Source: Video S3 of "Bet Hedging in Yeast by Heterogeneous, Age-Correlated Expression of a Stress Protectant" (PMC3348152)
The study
The authors use time-lapse microscopy of many small colonies (microcolonies), each growing from isolated cells of a clonal Saccharomyces cerevisiae population, to measure how growth and protein expression vary between genetically identical cells.

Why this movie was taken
To follow growth and the level of one protein together in individual live cells and their descendants. The haploid cells carry GFP fused to Tsl1, a regulator of synthesis of the sugar trehalose, at its own genomic locus, so GFP brightness reports Tsl1 abundance. Cells were kept in logarithmic growth for at least 24 h, then plated sparsely on Concanavalin A-coated glass in synthetic complete liquid medium at 30°C. No stress or drug is described for this movie. Top panel: GFP fluorescence (greyscale). Bottom panel: bright-field of the same field. 10× objective; growth for 9 h. The assay normally takes one image per hour, but the exact frame times are not printed and some frames may be repeats. No scale bar.

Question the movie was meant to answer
How do Tsl1-GFP signal and cell division behave in individual cells and their descendants over time?

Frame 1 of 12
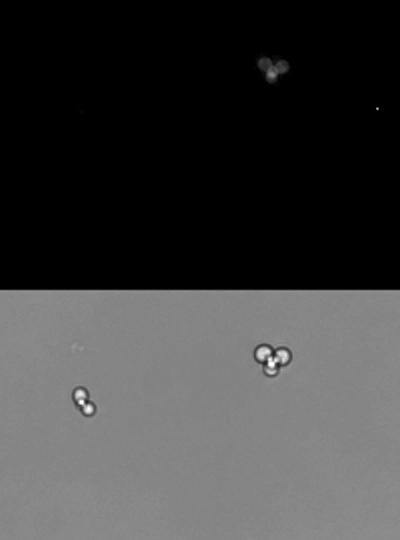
These are two founder groups of budding yeast, genetically identical, yet they start in different Tsl1 states. The group of three attached cell bodies carries clear Tsl1-GFP, spread through each body as expected for a cytosolic protein, while the attached pair is almost dark in GFP despite looking intact in bright-field. Tsl1 is a regulatory subunit of the complex that makes trehalose from UDP-glucose and glucose-6-phosphate. In other work, trehalose acts as a reserve sugar and stress protectant, and TSL1 is held low by Ras/PKA signalling in rich glucose and raised by Msn2/4 when that signalling falls or stress comes. Well-fed cells would therefore be expected to hold little Tsl1, so the bright group is probably in a slow-growth or stress-like state, although one frame cannot show growth rate.

Each yeast cell grows by pushing out a bud that inherits cytoplasm, and with it existing Tsl1. The level in a lineage thus reflects synthesis against dilution by growth and any degradation. Both groups look like mothers with attached buds or newly divided daughters, but bright-field cannot tell whether cytokinesis is complete. The movie will test whether the two lineages divide at different rates and whether descendants keep their founders' Tsl1 level.

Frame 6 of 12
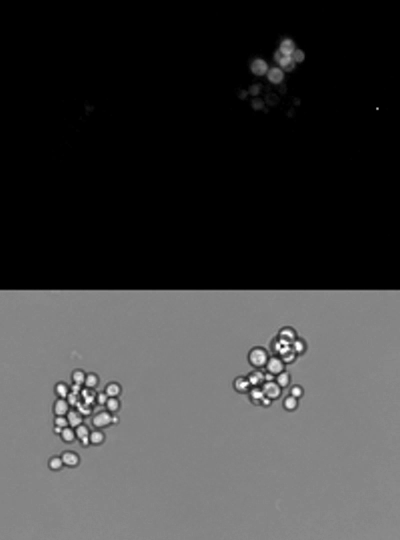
The two lineages grow at different rates, and the brighter one grows more slowly. The nearly dark pair passes through three bodies and about a dozen to reach roughly 25, many with small buds and almost no Tsl1-GFP. The bright trio reaches only about 15; stacking makes both counts approximate.

The bright lineage also splits into two Tsl1 states. All of about five bodies are still bright in frame 3, but by frame 4 one cluster has dimmed while six cells beside it stay bright. From frame 4 to frame 6 the dim cluster's area more than doubles while its total Tsl1-GFP stays nearly constant, so its average falls by about 60%. That is what dilution of inherited protein predicts, with little net synthesis. The six bright cells add no clear body over the same frames, yet their total signal rises by about a third and they exceed the founders, so their synthesis outpaces loss.

Sharing the same medium argues against nutrient supply as the cause and favours an internal difference, perhaps in PKA–Msn2 activity, which controls cell-to-cell Tsl1 variation in other work [PMC6241136]. Some bright cells are large and round, which could reflect replicative age, but their ancestry is unresolved. Descendants clearly do not all keep their founders' level.

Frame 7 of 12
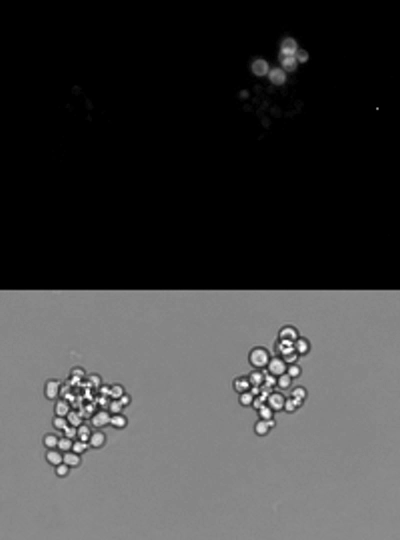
Growth in the slow colony now comes almost entirely from its low-Tsl1 cells. The half-dozen bright cells stay strongly Tsl1-GFP-positive and add no clear new buds, although their stacked part could hide small ones. At least one of them still swells slightly, so they have not stopped making mass. Their dim neighbours add several bodies and extend outward, with a fresh bud on the outermost cell. The dim cells' average signal falls by about a third, as expected if synthesis is low and growth keeps diluting old protein. One cell at the colony edge keeps more Tsl1 than the rest, so the decline is uneven.

The dark lineage keeps budding quickly: one elongated mother's tiny bud swells to nearly full daughter size over this interval.

The colony's intermediate growth therefore mixes near-stalled and proliferating cells. Tsl1 marks the slow state here, probably through low PKA or active Msn2/4, but nothing shows that Tsl1 itself causes it.

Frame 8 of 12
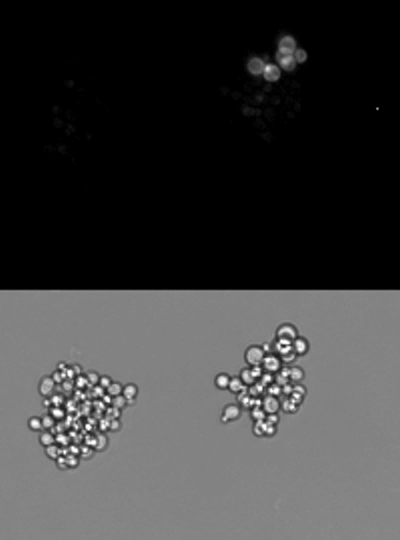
The gap between the two Tsl1 states persists while the low-Tsl1 cells do nearly all the multiplying. The dark lineage packs the spaces between its cells with new bodies and piles into layers, because daughters stay close to their mothers. Its slightly more visible Tsl1-GFP is probably overlapping cells adding faint signals, not clear induction. The dim cells of the other colony also multiply, and the edge cell that had kept more Tsl1 no longer stands out, consistent with continuing dilution, though the shuffling makes its identity uncertain.

The large bright cells keep their size and most of their Tsl1, as expected when little growth dilutes it. A small, faintly fluorescent body now sits between two of them, and another bright cell has a bright spot that could be an overlying bud. Near-stalled may therefore mean very slow division rather than full arrest.

A dim budding cell now lies detached beside this colony, so its ancestry is uncertain.

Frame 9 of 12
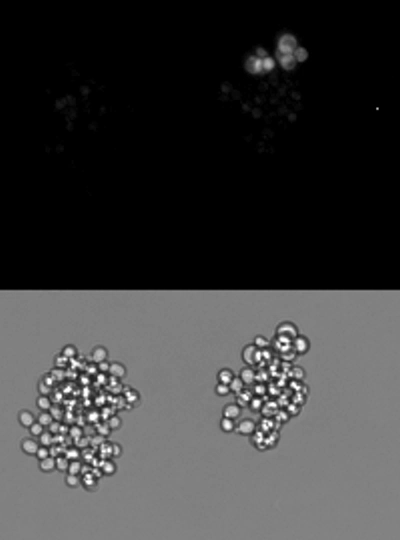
The strongly Tsl1-positive cells are dividing slowly rather than being arrested. The small, faint body between two of them has swollen to roughly the size of a new daughter and carries clear Tsl1-GFP, probably inherited through the bud neck, although its mother cannot be identified. It is already about as bright as the unstacked part of its largest neighbour despite being thinner, so its Tsl1 concentration is probably no lower. A second small body probably accounts for the brightest spot in this cluster, where a bright dot lay over one cell before, but it is stacked and its outline is unclear. The clear new bud grew about as fast as those on dim cells, so the delay may lie mainly before budding, in G1; the movie has no cell-cycle marker to test this.

The dim cells still supply most new bodies. The detached cell's tiny bud reaches near-daughter size, and the outermost single cell gains a companion, probably its daughter. The dark lineage spreads outward and thickens. Its Tsl1 stays very low, though a couple of spots, in single or overlapping cells, stand slightly above the rest.

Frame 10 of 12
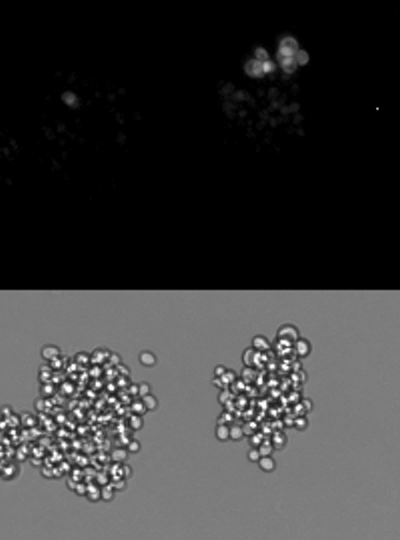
A patch of clear Tsl1-GFP now stands out within the colony that had been almost uniformly dark. It is probably two overlapping, moderately positive cells, whose signals add to make the bright centre; each would still be well above the surrounding cells. If they descend from the dark founders, this lineage too can raise Tsl1. The rise need not be abrupt, because one or two slightly brighter spots lay in the same part of the colony one frame earlier. Ancestry is no longer secure, though: a dense group of low-Tsl1 cells has joined the colony's outer side, too many to come from one round of budding, so probably a neighbouring colony shifted or spread into contact, and a lone cell has also appeared nearby. The bright cells could be immigrants.

In the slow colony, the young body among the Tsl1-rich cells has enlarged further and brightened. The gain in brightness roughly matches its greater thickness, so its Tsl1 concentration has held while its volume grew several-fold. That takes a fresh supply of Tsl1, made in the young cell or passed from its mother while the neck is open. The probable second young body stays bright among the stacked cells, while the dim cells keep multiplying.

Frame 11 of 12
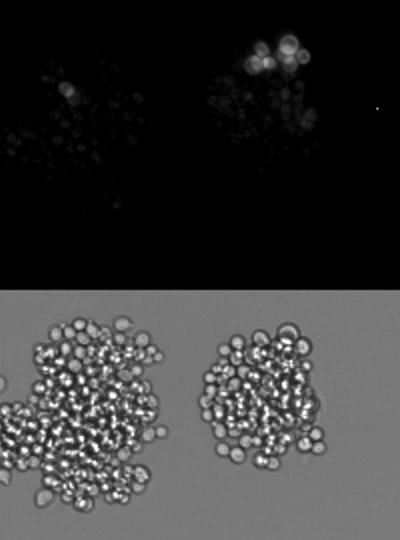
The high-Tsl1 state holds while low-Tsl1 cells go on multiplying around it. In the slow colony the Tsl1-rich group now numbers about eight bodies: the six older ones, the clear young one, and the probable second young cell, which now shows more of its outline beside two large cells. The first young cell has grown close to its smaller neighbours' size. Its signal stays clear but is slightly weaker, and its total Tsl1 is about unchanged, so synthesis in it may have slowed to roughly match loss. The largest cell shows a bright rim around a darker centre, as some of this group have in earlier frames. This is expected if Tsl1 fills the cytoplasm but is excluded from a large vacuole. A large vacuole could go with age or slow growth, but neither is shown here.

The Tsl1-positive patch in the dark colony persists and has begun to resolve into a brighter body and a dimmer one, still partly overlapping. They could be mother and daughter or unrelated neighbours, since crowding hides any bud neck.

Low-Tsl1 cells thicken both colonies and extend their edges. A slightly brighter patch in the slow colony lies over stacked cells, so induction there is doubtful.

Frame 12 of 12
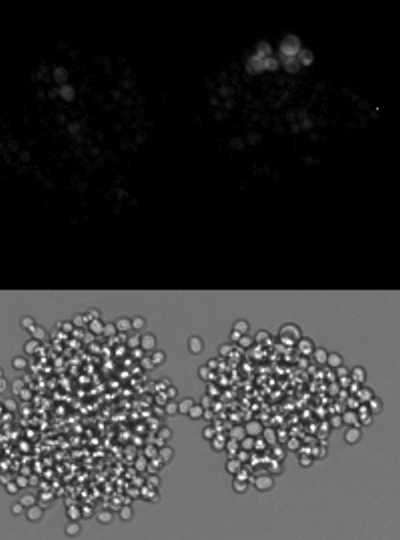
The low-Tsl1 cells make up nearly all of the final expansion, while the Tsl1-rich group ends at about eight bodies with no clear new bud. The largest of these keeps its size, clear Tsl1-GFP and its vacuole-like dark centre. The group as a whole is about a quarter dimmer and some companions look blurrier, so crowding may have lifted them out of focus, and a real loss of Tsl1 is uncertain.

The slow colony's far side gains a broad wedge of dim cells, too many for budding at its edge alone. Stacked cells probably spilled onto the glass as growth pushed them outward. A short chain of cells now nearly bridges the two colonies, making ancestry at the margins unsafe.

In the once-dark colony, the brighter Tsl1-positive body now lies clear of its companion. The patch's peak falls because their signals no longer add; the body itself keeps about the same level. A weaker positive cell lies nearby, perhaps the former companion, and a fainter one deeper in. The positive state has therefore lasted at least from frame 10 to the end, provided these are the same cells.

Overall, high Tsl1 marks a slow-dividing state that lasts for hours but is not passed to every descendant. The movie shows this association, not its cause.

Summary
Tsl1 level in a yeast cell reflects synthesis set against loss by growth, budding and degradation. Times are approximate, assuming even spacing over 9 h; hourly images would make them somewhat later. At the start, a Tsl1-positive trio and a nearly dark pair shared the same medium. By frame 6 (about 4 h) the dark pair had become about 25 bodies and the trio about 15. The trio's colony had split by frame 4 (about 2.5 h). In one cluster total Tsl1-GFP stayed nearly constant while area more than doubled, as expected for diluted inherited protein. Six other cells gained about a third more signal without clear budding. From frame 7 (about 5 h) the dim cells supplied nearly all new bodies. The bright group gained one clear young body and probably a second over frames 8–9, so its state was slow rather than arrested. A Tsl1-positive patch, probably two overlapping cells, appeared in the dark colony at frame 10 (about 7.5 h). By 9 h both colonies were large, mostly dim and layered, with about eight bright bodies in the slow colony.

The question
The movie answers this partly. High Tsl1-GFP goes with slow division: the six bright cells of frame 4 become only about eight by the end, while dim cells in the same colony multiply many-fold. The state lasts for hours but is not inherited uniformly: most descendants in the slow colony are dim and proliferate, whereas the young bodies of frames 8–12 keep clear signal. The dark lineage stays mostly low, with a possible late rise in frames 10–12. Only two founder groups are followed, stacking hides buds and mothers, and cells from outside may have joined. The movie cannot give individual division times, secure pedigrees, or a causal role for Tsl1. In other work, deleting TSL1 leaves the distribution of microcolony growth rates nearly unchanged, and Msn2 is needed for the variation in Tsl1 [PMC6241136], so Tsl1 is more likely a marker than a brake. A later sorting study found no effect of initial TSL1 expression on microcolony growth [PMC7876269], so founder level alone may predict poorly.

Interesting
1. Several Tsl1-rich cells are unusually large, and some show vacuole-like dark centres at times from frame 4 onward. They could be replicatively old mothers whose daughters recover fast growth, since Tsl1 correlates with replicative age in other work [PMC3927587], or cells delayed in G1. Size is clear; age is a guess. Bud-scar staining, a vacuole dye and a Whi5 reporter would separate these ideas.

2. The clear young body among the bright cells keeps its Tsl1 concentration roughly constant while its volume grows several-fold (frames 9–10), then its total levels off. It may inherit an active stress-like programme, or be filled through an open bud neck. Confidence is moderate to low, because thickness and focus change signal. Tracking single mothers and daughters in a microfluidic device, with a septin marker, Msn2 localization and an unstable TSL1-promoter reporter, would test it.

3. Tsl1-positive cells appear in the dark colony (frame 10); the brighter one seems to hold its level to frame 12 once overlap is allowed for. Low-Tsl1 cells may switch spontaneously, crowding may induce them, or they may be immigrants. Slightly brighter spots nearby in frame 9 hint at a local, gradual rise. Confidence is low. Isolated founders imaged every few minutes under fresh-medium flow, with confocal sections, would distinguish these.

